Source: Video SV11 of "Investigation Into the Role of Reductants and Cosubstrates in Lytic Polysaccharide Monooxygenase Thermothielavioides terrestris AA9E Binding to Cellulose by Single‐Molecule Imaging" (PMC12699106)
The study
The authors use single-molecule TIRF microscopy to film a fluorescently labelled fungal LPMO (TtAA9E, a copper enzyme that oxidatively cleaves cellulose) on purified algal cellulose fibrils, varying the oxygen-scavenging buffer, pH, reductant and copper.

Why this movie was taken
It is the condition without added reductant in PCA/PCD buffer at pH 7.5, for comparison with added ascorbic acid and with the glucose oxidase/catalase buffer. PCA/PCD removes oxygen without making hydrogen peroxide. There are no cells. Cellulose from Cladophora aegagropila lies on a glass coverslip; only the enzyme carries a dye (Cy5, grey scale), at 50-100 pM in the methods. TIRF lights only a thin layer at the glass. Single panel, no printed clock or scale bar. Images were taken with 1 s integration; 301 frames would be about 5 min. The matching figure's field is 31.8 × 31.8 µm. The video is compressed for 7 fps playback.

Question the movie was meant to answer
Does the labelled enzyme bind to cellulose fibrils in this buffer without added reductant, and does the signal change over time?

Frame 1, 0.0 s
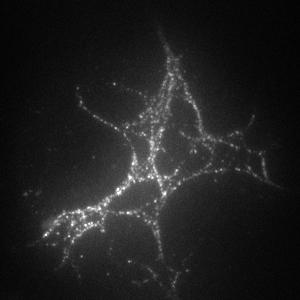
TtAA9E is a secreted fungal enzyme that helps break down crystalline cellulose. Its active site holds one copper in a flat face that meets the fibril surface. In LPMOs generally, a reductant converts Cu(II) to Cu(I), and the reduced enzyme uses hydrogen peroxide or oxygen to oxidise and break a glycosidic bond; in several LPMOs reduction also strengthens binding to cellulose. Here no reductant is added, and PCA/PCD removes oxygen without making peroxide, so turnover should be scarce and the movie mainly tests binding. PCA is itself a catechol, however, and might reduce some of the copper.

The enzyme is already on the cellulose when the record opens. Because only TtAA9E carries dye, the branching network appears solely where enzyme decorates it: as separate puncta along thin fibrils, and as crowded, merging signal on bundles and junctions, which probably offer more binding surface per unit length. Few puncta lie on the bare glass, so attachment strongly favours cellulose. Hazy fibril ends probably rise away from the glass.

Each punctum could be one enzyme or several close together. A single frame cannot give residence time, exchange or catalysis, and later dimming could mean either release or Cy5 bleaching.

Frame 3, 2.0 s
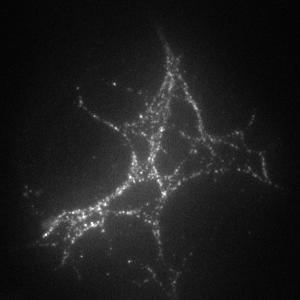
TtAA9E stays bound across the cellulose network, but the set of lit positions on the fibrils is already changing from second to second. Some puncta hold their place through all three exposures, including isolated ones on the thin upper-left fibril and the bright one at the lower central junction, so some attachments, or closely spaced groups of enzymes, last at least about 2 s. Others weaken, such as a cluster on the thick bundle running toward the lower left and several on the sparse side fibrils. A few positions become brighter or newly distinct, notably in the central mesh.

Loss could be release or Cy5 bleaching. The gains cannot be bleaching: they fit arrival from solution or a dye recovering from a dark state, and in crowded regions overlapping spots and video compression could mimic either. The fibrils keep their layout, so the changes do not come from network movement. Nothing here indicates cleavage; the data support binding without added reductant, with exchange possible but unproven.

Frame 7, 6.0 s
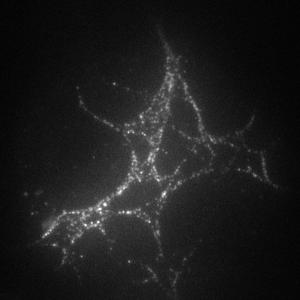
The TtAA9E signal on cellulose is falling overall, with losses outpacing gains over these 4 s. The short strand running down to the bright central junction loses its lower puncta by about 4 s, and the right-hand fibril fades along one stretch by 5-6 s. These gaps need not be cuts: cellulose without lit enzyme is invisible here, and neighbouring fibrils keep their positions. Release, Cy5 bleaching or a dark dye state could each empty a stretch.

Some positions outlast this decline. The junction cluster and isolated spots, including the one on the faint upper-left side strand, are still lit at 6 s though some are dimmer, so attachment probably lasts at least several seconds at those sites. A few puncta become newly distinct, such as those at the left edge of the central mesh at 6 s and near the left outlying patch, consistent with binding from solution or dye recovery. At picomolar enzyme, slow replacement would let bleaching dominate, but these frames cannot separate it from release.

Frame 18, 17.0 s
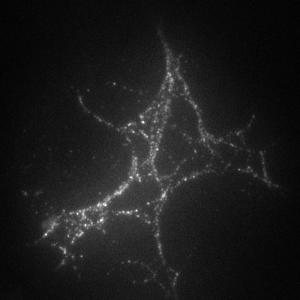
TtAA9E keeps its hold on the cellulose through these 11 s while the lit positions turn over. The overall loss slows and levels off by about 10-12 s, roughly 17% below the first frame, so gains now match losses. The row of puncta on the short cross-strand in the lower centre stays recognisable throughout, so some sites, or clusters of enzymes, hold signal for about 10 s or longer, and a new bright punctum lands at its right end at 13 s. Elsewhere the spur below the lower-left bundle fades by about 10 s, and one sparse strand near the bottom disappears.

Meanwhile, an isolated punctum beside the lower junction becomes clear by 12 s and remains, and the thin arc near the bottom gains several puncta. Signal also returns to the gap above the bright junction, supporting the view that this stretch had lost lit enzyme rather than been cut. Because gains persist along fibrils, random flicker is a poorer explanation: enzyme is probably arriving from solution, though Cy5 leaving a dark state remains possible. Without added reductant, binding clearly continues; catalysis remains untested.

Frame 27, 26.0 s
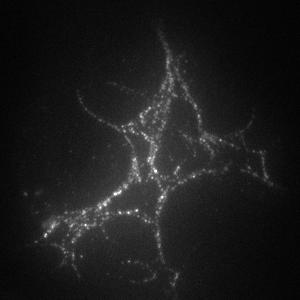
TtAA9E is filling in stretches of cellulose that carried little signal while it leaves, or goes dark at, other sites. The clearest gain is the gap between the upper-left fibril and the top of the lower-left bundle: faint signal extends into it by about 20 s, and from 23 s a thin, nearly continuous strand spans it. The fibril was probably there all along and has now gained enzyme. Its smooth look could come from several enzymes closer than the optical limit or sliding within the 1 s exposure, though a segment settling nearer the glass, or compression, could also contribute. A short segment inside the central loop also brightens from about 22 s.

The isolated punctum beside the lower junction, clear from 12 s, is gone by 20 s, and the one on the faint upper-left strand by 22 s; release and bleaching both fit. The cross-strand puncta persist, so lifetimes of lit sites vary widely. None of this shows cleavage.

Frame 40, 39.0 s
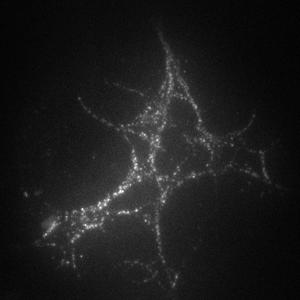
TtAA9E occupancy on the cellulose keeps redistributing, and some recent gains prove temporary. The strand between the upper-left fibril and the lower-left bundle, nearly continuous at 26 s, loses about a third of its signal in the next second, is broken by 30 s and is only partly lit at 39 s. Release or bleaching of a few enzymes could do this, but so could the segment lifting slightly out of the TIRF layer, since many points along it dim together at 27-28 s. The segment inside the central loop also weakens after about 28 s, and the bright spot on the central strand drops away at 35-36 s.

Enzyme signal meanwhile builds elsewhere: puncta bridge the top of the lower-left bundle and the central strand by 37-39 s, and the right-hand arc links up with the fibril beyond it. Cross-strand puncta still persist, although that strand's right end thins. Continued gains make bleaching alone insufficient and fit rebinding from solution, with dye recovery still possible. Because lost stretches can relight, none of these gaps is evidence of cleavage.

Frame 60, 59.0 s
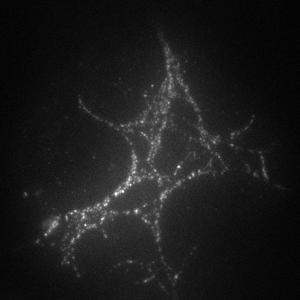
TtAA9E is returning to cellulose stretches that had gone dark, so occupancy keeps cycling rather than simply decaying. The link between the upper-left fibril and the lower-left bundle is weak through 46-49 s, then relights from 52 s and thinly spans the gap by 59 s. This second recovery shows that the cellulose was not lost or severed; rebinding fits, especially as most of the gain falls in the link's lower half, but a flexible segment settling back into the TIRF layer could contribute.

Enzyme also lights a short spur below the bundle, distinct by about 49 s, and a bright spot inside the central loop that appears at 50 s and lasts through 59 s. Against these gains, the upper part of the bundle dims after 49 s, the right-hand arc opens a gap and the faint upper-left side strand is gone by 59 s. The cross-strand row thins, but its right-hand punctum stays lit throughout, marking either a long-lived attachment or a site repeatedly reoccupied between exposures.

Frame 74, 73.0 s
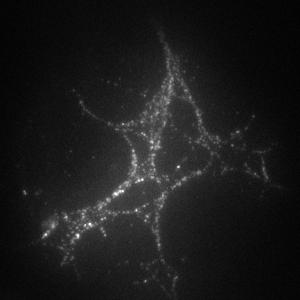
TtAA9E keeps redistributing over the cellulose, with the clearest gain at the lower end of the central strand. At 59-61 s this end stops short of the loop below or bends toward it; from 64 s puncta carry it straight down, and by 73 s the path is continuous, with more enzyme scattered between it and the lower-left bundle. Binding to a neighbouring, previously unlit fibril fits best, though a loose fibril shifting sideways or settling into the TIRF layer could contribute. A row of bright puncta also builds along the loop's upper edge by 71-73 s.

Residence is again uneven. The bright spot inside the central loop, lit since 50 s, remains through 73 s while the short strand beside it fades by about 64 s, suggesting an unusually stable attachment or a small cluster. The long-lived cross-strand punctum dims gradually from about 70 s, and the bottom arc and part of the right-hand arm lose signal. These losses could still be release or bleaching; neither indicates cleavage.

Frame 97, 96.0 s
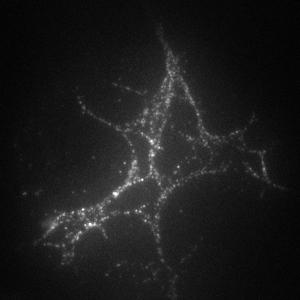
TtAA9E is relighting dark cellulose paths more than 90 s in, which an irreversible bleach of a fixed bound population could not produce. The faint upper-left side strand, dark at 59 s, regains scattered puncta that build into a row by about 88 s and persist to 96 s, so that fibril had been there all along. On the right, signal runs along a straighter outward branch from about 81 s, while the upward link to the neighbouring fibril thins. Enzyme redistribution between two existing fibrils would explain this, though one loose fibril shifting position remains possible.

Turnover is uneven. Puncta between the lower-left bundle and the central strand thin by 84-92 s, then a narrow bridge along the loop's upper edge relights at 96 s. The spot inside the central loop, lit since 50 s, is still visible but dimmer, suggesting a cluster losing members or having some of its dyes bleach, though focus could contribute. A row of puncta joins it to the junction at 81-88 s, then mostly fades. A single punctum also lands on bare glass beside the bundle within one exposure at 88 s and stays, the abrupt onset expected of one labelled unit arriving from solution.

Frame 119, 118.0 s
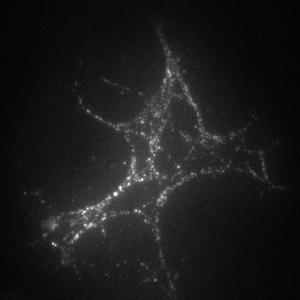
TtAA9E keeps a broadly steady presence on the cellulose approaching two minutes, while its distribution shifts toward the lower-left bundle. Puncta fill in along the bundle's neck until it reads as a nearly unbroken row at 118 s. A bright pair near its outer end, faint at about 107 s, is strong by 114-118 s, probably from new binding of one or a few enzymes, though dye recovery is possible.

Enzyme signal drains elsewhere. The link from the upper-left fibril, continuous at 96-100 s, thins to scattered puncta, and the joint between the central strand and the loop below is mostly dark by 118 s. The strand edging the bundle's far end also fades, leaving a hazy patch, so that end may partly lie above the glass.

The brightest punctum on the neck and the spot inside the central loop both persist, the latter for about 68 s since it appeared at 50 s. Such sites probably hold stable enzymes or clusters, or reload repeatedly. None of these gaps shows cleavage.

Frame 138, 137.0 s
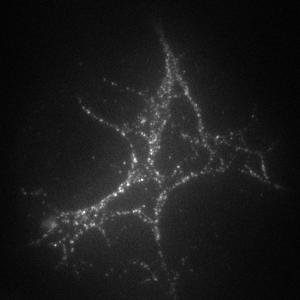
TtAA9E shifts its occupancy away from the lower-left bundle and back onto connections that were dark. At the joint between the central strand and the loop below, puncta build from about 124-128 s and form a continuous curved path by 137 s. The right end of the cross-strand again reaches the lower junction, and a descending strand links the right-hand fibril to the loop's arc by 134-137 s as the outward arm there thins. Rebinding fits best, although loose fibrils shifting or settling could contribute, especially on the right.

The bundle's neck dims after about 130 s, including its brightest punctum, and the bright outer pair weakens after 124 s. Release or bleaching fits both. Two isolated spots on bare glass left of the mesh stay lit throughout, as does the central-loop spot, now about 87 s old. The brighter glass spot has held since it landed at 88 s; if it is a single enzyme, Cy5 can survive at least 49 s here, so faster losses could include genuine release. The fainter one has not changed since the first frame and may be a particle or aggregate rather than one dye.

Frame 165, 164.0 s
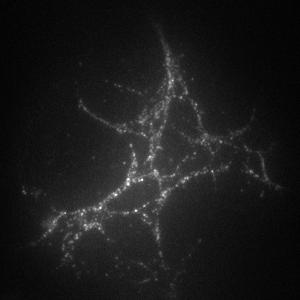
TtAA9E keeps switching which cellulose paths it marks, now building a connected route through the centre. Puncta climb into the central loop from about 146 s, and from 155 s others extend from the lower-left bundle's neck across the central strand, joining that row by 164 s. Binding to fibrils already present fits best, though a loose segment settling toward the glass could help.

The link from the upper-left fibril gaps at 150 s, refills by 155 s and loses its upper part again by 164 s, so that gap is again not a lasting cut. The crowded upper mesh thins to narrower strands, and the descending right-hand strand retracts to a stub. Release, bleaching or slight lifting could explain these losses.

The bright glass spot that landed at 88 s is still lit, 76 s later, while the central-loop spot drops away at about 162 s after some 112 s. If the glass spot is one enzyme, Cy5 can last that long, strengthening the case that many faster losses on cellulose include release.

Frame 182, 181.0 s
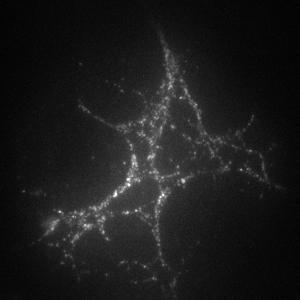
TtAA9E signal returns to the link between the upper-left fibril and the lower-left bundle while draining from the right-hand arc of the loop below. The link is weakest at about 170 s, then its signal roughly doubles by 180 s as the lit part lengthens upward from the bundle and thinly spans the gap. The lower half gains strongly while much of the upper half barely changes, so local binding at several sites explains this better than the whole 2 µm segment dropping into the TIRF layer, although a gradual settling from the bundle end is possible. That repeated recovery again argues against a lasting cut.

The arc, an unbroken row at 164 s, thins from about 170-172 s and is mostly dark by 181 s, apart from a bright cluster that outlasts its neighbours and a new punctum that lands near its outer end at 177 s. Release, bleaching or lifting could explain this uneven loss. The row into the central loop has also faded, whereas the descending right-hand strand lengthens again.

The bright glass spot persists, now 93 s after landing. The two intense specks off the fibrils at 167 s last one frame and are probably camera hits rather than enzyme.

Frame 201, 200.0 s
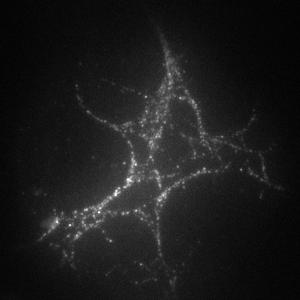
TtAA9E reloads the right-hand arc of the loop below, recovering most of what it lost by 181 s. Signal accumulates between the lower junction and the right-hand fibril from 184 s, forms a nearly continuous row by about 194 s, and traces a clear curve at 200 s. This progressive filling over roughly 10 s fits successive binding better than a single segment dropping into the TIRF layer, though gradual settling could contribute. The cellulose was therefore still there, so the dark interval was not cleavage. The arc's bright cluster meanwhile dims, perhaps as it loses members or dyes bleach.

The link to the lower-left bundle stays lit, and enzyme now marks the upper-left fibril farther out. The central strand thins just above the cross-strand, and most of the bottom arc fades. A fresh spot appears at the central-loop position at 185 s, where the earlier long-lived one had been dark for about 20 s, and is lost again by 199 s. Loss, a gap and relighting at one place fit a preferred site that new enzyme reloads, though a long Cy5 dark state is possible. The bright glass spot persists, now 112 s after landing.

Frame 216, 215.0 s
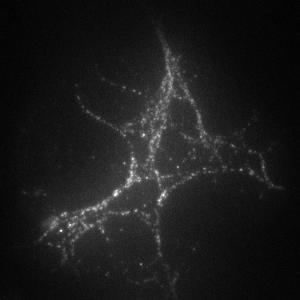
TtAA9E reoccupies the lower central strand while the link to the lower-left bundle stays sparse. Puncta fill the gap just above the cross-strand by about 205 s, and by 208 s the strand reads continuously into the lower junction. The link opens near its top at 208 s, is faintly spanned again at 210-212 s, then gaps at 215 s. Its total signal hardly changes meanwhile: some points gain as many others lose, which fits enzymes exchanging one by one better than the whole segment moving in and out of the TIRF layer.

The right-hand arc thins near the junction, yet new puncta carry its outer end to the far-right fibril. Enzyme also outlines a straighter path from the upper mesh to the right-hand strand, through redistribution or slight fibril movement. In the lower-left bundle, a bright punctum arrives within one exposure at 203 s and stays through 215 s at constant brightness, consistent with binding and residence of at least 12 s, though dye recovery could also start it. The bright glass spot persists, 127 s after landing. The signal still reports occupancy, not cleavage.

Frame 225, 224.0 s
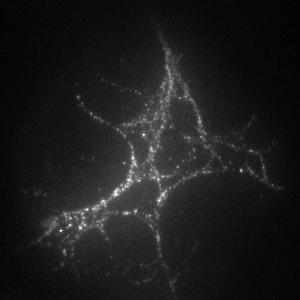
TtAA9E signal again spans the link between the upper-left fibril and the lower-left bundle: the gap is still open at 216 s, faintly bridged at 218 s and continuous from about 220 s through 222 s, thinning near the top by 224 s. The left edge of the upper mesh meanwhile resolves into a narrow row of puncta meeting the same joint. Most of the link's gain falls in its lower half while the upper half changes little, so new binding at a few sites is the simpler reading, though slight settling or straightening of flexible cellulose could add to it.

The right-hand arc does the opposite, losing signal toward its outer part, where one punctum lit since 177 s outlasts its neighbours. It brightens in a step at 222 s, as if a second enzyme landed within the same diffraction-limited spot. Release or bleaching with a local gain fits that uneven pattern better than lifting of the whole segment. The isolated spot above the bottom arc is gone by 224 s, whereas the bright punctum that reached the lower-left bundle at 203 s remains at constant brightness, extending its dwell to about 21 s, if it is the same molecule or cluster.

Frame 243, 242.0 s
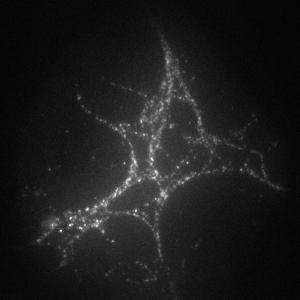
TtAA9E again refills the outer right-hand arc, dark at 224 s: the arc stays patchy through 236 s, then puncta join into a nearly continuous row to the far-right fibril by 242 s. Its bright punctum steps back down at 230 s to its earlier brightness and stays lit at 242 s. A step up and then down on a lasting spot fits a second enzyme that shared the site for about 8 s and then left or bleached while the first held on. The link to the lower-left bundle weakens at about 230 s, then stays spanned from 233 s. Beside it, the crowded signal between the bundle's neck and the central strand thins into two distinct paths, from enzyme loss or slight fibril rearrangement.

A punctum appears in the central loop by 230 s and stays through 242 s, while an isolated spot on bare glass appears by 236 s and persists. The glass spot could be nonspecific adsorption, a reminder that arrivals need not all be cellulose-specific. The lower-left punctum that landed at 203 s has now lasted 39 s. Nothing here reports cleavage.

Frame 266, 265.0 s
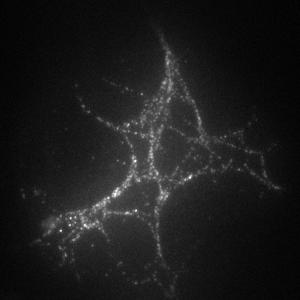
TtAA9E now concentrates on the left half of the short cross-strand in the lower centre, which brightens into a firm, straight line by about 250 s and stays lit to 265 s, while the curved right half thins. One half gaining as the other loses fits local binding and release, although a segment drawn closer to the glass could also brighten smoothly.

The right-hand arc divides in a similar way: a bright cluster near the junction is clear by 250 s and persists, whereas the outer row breaks into pieces by 265 s. The diagonal row in the central loop fades after about 254 s, and a faint strand from the mesh to the right-hand fibril becomes distinct at 261-265 s. The link to the lower-left bundle thins at 250 s, recovers by 254 s and thins again.

Two intense puncta in the lower-left bundle last all 23 s, so some sites hold lit enzyme far longer than their neighbours. Even after four minutes without added reductant, binding continues; cleavage remains untested.

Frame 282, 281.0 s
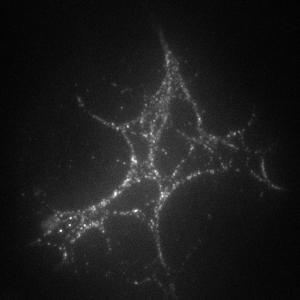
TtAA9E reoccupies the diagonal row in the central loop that had faded after about 254 s: a few puncta return near its lower end by 273 s, others follow toward the right-hand fibril by 276-278 s, and they form one narrow line by 281 s. This punctate filling over about 8 s fits successive binding, though a loose fibril drawing taut near the glass could sharpen the line. Its return again shows that the earlier fading was not a lasting cut.

The link to the lower-left bundle is continuous from 268 s, reaches its brightest of the record at about 273 s and then dims along most of its length by 281 s. Here most points rise together and later fall together, so the segment settling and lifting near the glass is plausible alongside binding. Losses continue elsewhere. The upper-left side strand mostly fades after 270 s, the outward right-hand arm breaks up, and the bright cluster near the junction evens out into an ordinary row, through release or bleaching.

The cross-strand's bright punctum and the most intense lower-left punctum persist. So does the glass spot from 88 s, now lit for 193 s and joined by a second close by since about 253 s. Long dwell therefore does not require cellulose, so persistence alone cannot identify productive binding.

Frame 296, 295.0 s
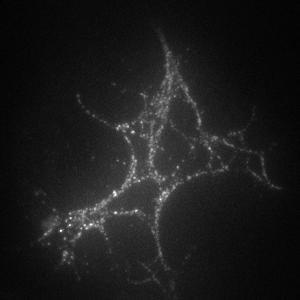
TtAA9E is leaving, or going dark on, the diagonal row in the central loop that it had just reoccupied: the row breaks up by 286 s, and only a few puncta near its lower end remain from 288 s. Such a brief complete phase fits short-lived binding or a loose fibril lifting again. The crowded patch between the lower-left bundle's neck and the central strand also thins to a narrow bridge by 293-295 s.

Enzyme gains elsewhere offset these losses. Several bright puncta gather at the joint of the upper-left fibril by 295 s, the outward right-hand arm becomes continuous again, and a short spur beside the upper mesh reappears. The link to the lower-left bundle dips at about 286-290 s and recovers by 295 s, spanned throughout.

The most intense lower-left punctum and the two close bare-glass spots persist. Nearly five minutes in, the network remains well decorated without added reductant, so binding continues with probable exchange, while fibril motion and dye behaviour remain contributors and cleavage is unmeasured.

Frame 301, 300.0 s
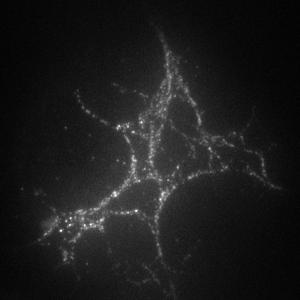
TtAA9E ends the record still spread across the cellulose, with sites changing even in these last 5 s. The upper-left side strand, mostly dark since about 270 s, shows scattered puncta at 296 s and forms a recognisable row toward the upper mesh by 298-300 s, so that cellulose had been neither lost nor detached. Stepwise rebinding fits, though a loose fibril settling near the glass could help. The spur below the lower-left bundle empties over about 3 s, its middle at 297 s and its tip at 298-299 s; this sequence fits separate losses, though the fibril peeling away from the glass is possible.

The cross-strand's bright punctum, the most intense lower-left punctum and the two close bare-glass spots persist, and a new glass spot lasts from 298 to 300 s.

Over five minutes, then, enzyme binds cellulose without added reductant. After the early dip the fibrils keep about 200 distinguishable spots, and arrivals match losses throughout. Spots more than about half a micrometre apart change independently, so exchange of individual enzymes is the likeliest main cause, with occasional fibril motion and Cy5 photophysics contributing, and catalysis unmeasured.

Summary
TtAA9E is a secreted fungal copper enzyme that docks on crystalline cellulose and, once reduced and supplied with a cosubstrate, cleaves it. Here no reductant was added and PCA/PCD removes oxygen, so the movie mainly reports binding. Enzyme already decorates the fibrils at 0 s, most densely on bundles and junctions and only sparsely on glass. Fibril signal falls about 17% in the first 10 s, then holds nearly level to 300 s.

Behind that level signal occupancy keeps turning over. About 200 spots can be told apart at any moment, new ones appear as often as old ones vanish, and roughly half of those lit at one time are gone about 10 s later. The link to the lower-left bundle empties and refills repeatedly (lit at 26, 59, 155, 181 and 222 s). The right-hand arc is mostly dark at 181 s and reloads by 200 s; its outer part thins by 224 s and refills by 242 s. Such recoveries mean the gaps were not lasting cuts. At 300 s the same network is still marked.

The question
This movie answers partly. Binding without added reductant is clear: enzyme outlines the cellulose at 0, 39, 137, 224 and 300 s, far above the bare glass. Change over time is also clear, as an early dip (0-10 s) followed by balanced losses and gains. Irreversible bleaching alone cannot hold the spot number level, and abrupt one-exposure arrivals (13, 88, 203 s) fit binding from solution. If the early dip is bleaching of enzyme bound before illumination, bleaching is the smaller part of the loss; a glass spot staying lit from 88 to 300 s also shows that at least some labels last. True release rates remain unresolved, because crowding, bleaching, dark states and fibril movement also end spots. The movie alone cannot show whether reductant or the other buffer alters binding, and it does not measure cleavage.

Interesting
Preferred sites: the cross-strand's right end is lit from 13 s to 300 s with changing brightness, and a central-loop site lit from 50 to 162 s relights at 185 s after about 20 s dark. They could be defects, exposed fibril faces or fibril crossings that reload. Confidence is moderate for recurrence, low for cause. Test by accumulating localisations and overlaying AFM of the same fibrils.

Very unequal dwell: a lower-left punctum lands in one step at 203 s and stays at constant brightness to 300 s, while a typical spot is followed for only about 5 s. It could be a tightly bound enzyme, a cluster or an aggregate; a glass spot is similarly durable. Confidence in the spread is high, in its meaning low. Test with bleaching-step counts, varied laser exposure and enzyme inactivated at its copper site.

Independent sites, with rare collective episodes: spots more than about half a micrometre apart generally change independently, even along the link, which favours exchange of individual enzymes over fibrils bobbing through the TIRF layer. At 22-28 and 263-281 s, though, most of the link brightens and dims together, suggesting occasional movement that could mimic binding. Confidence is moderate. Test by labelling the cellulose in a second channel or anchoring it.

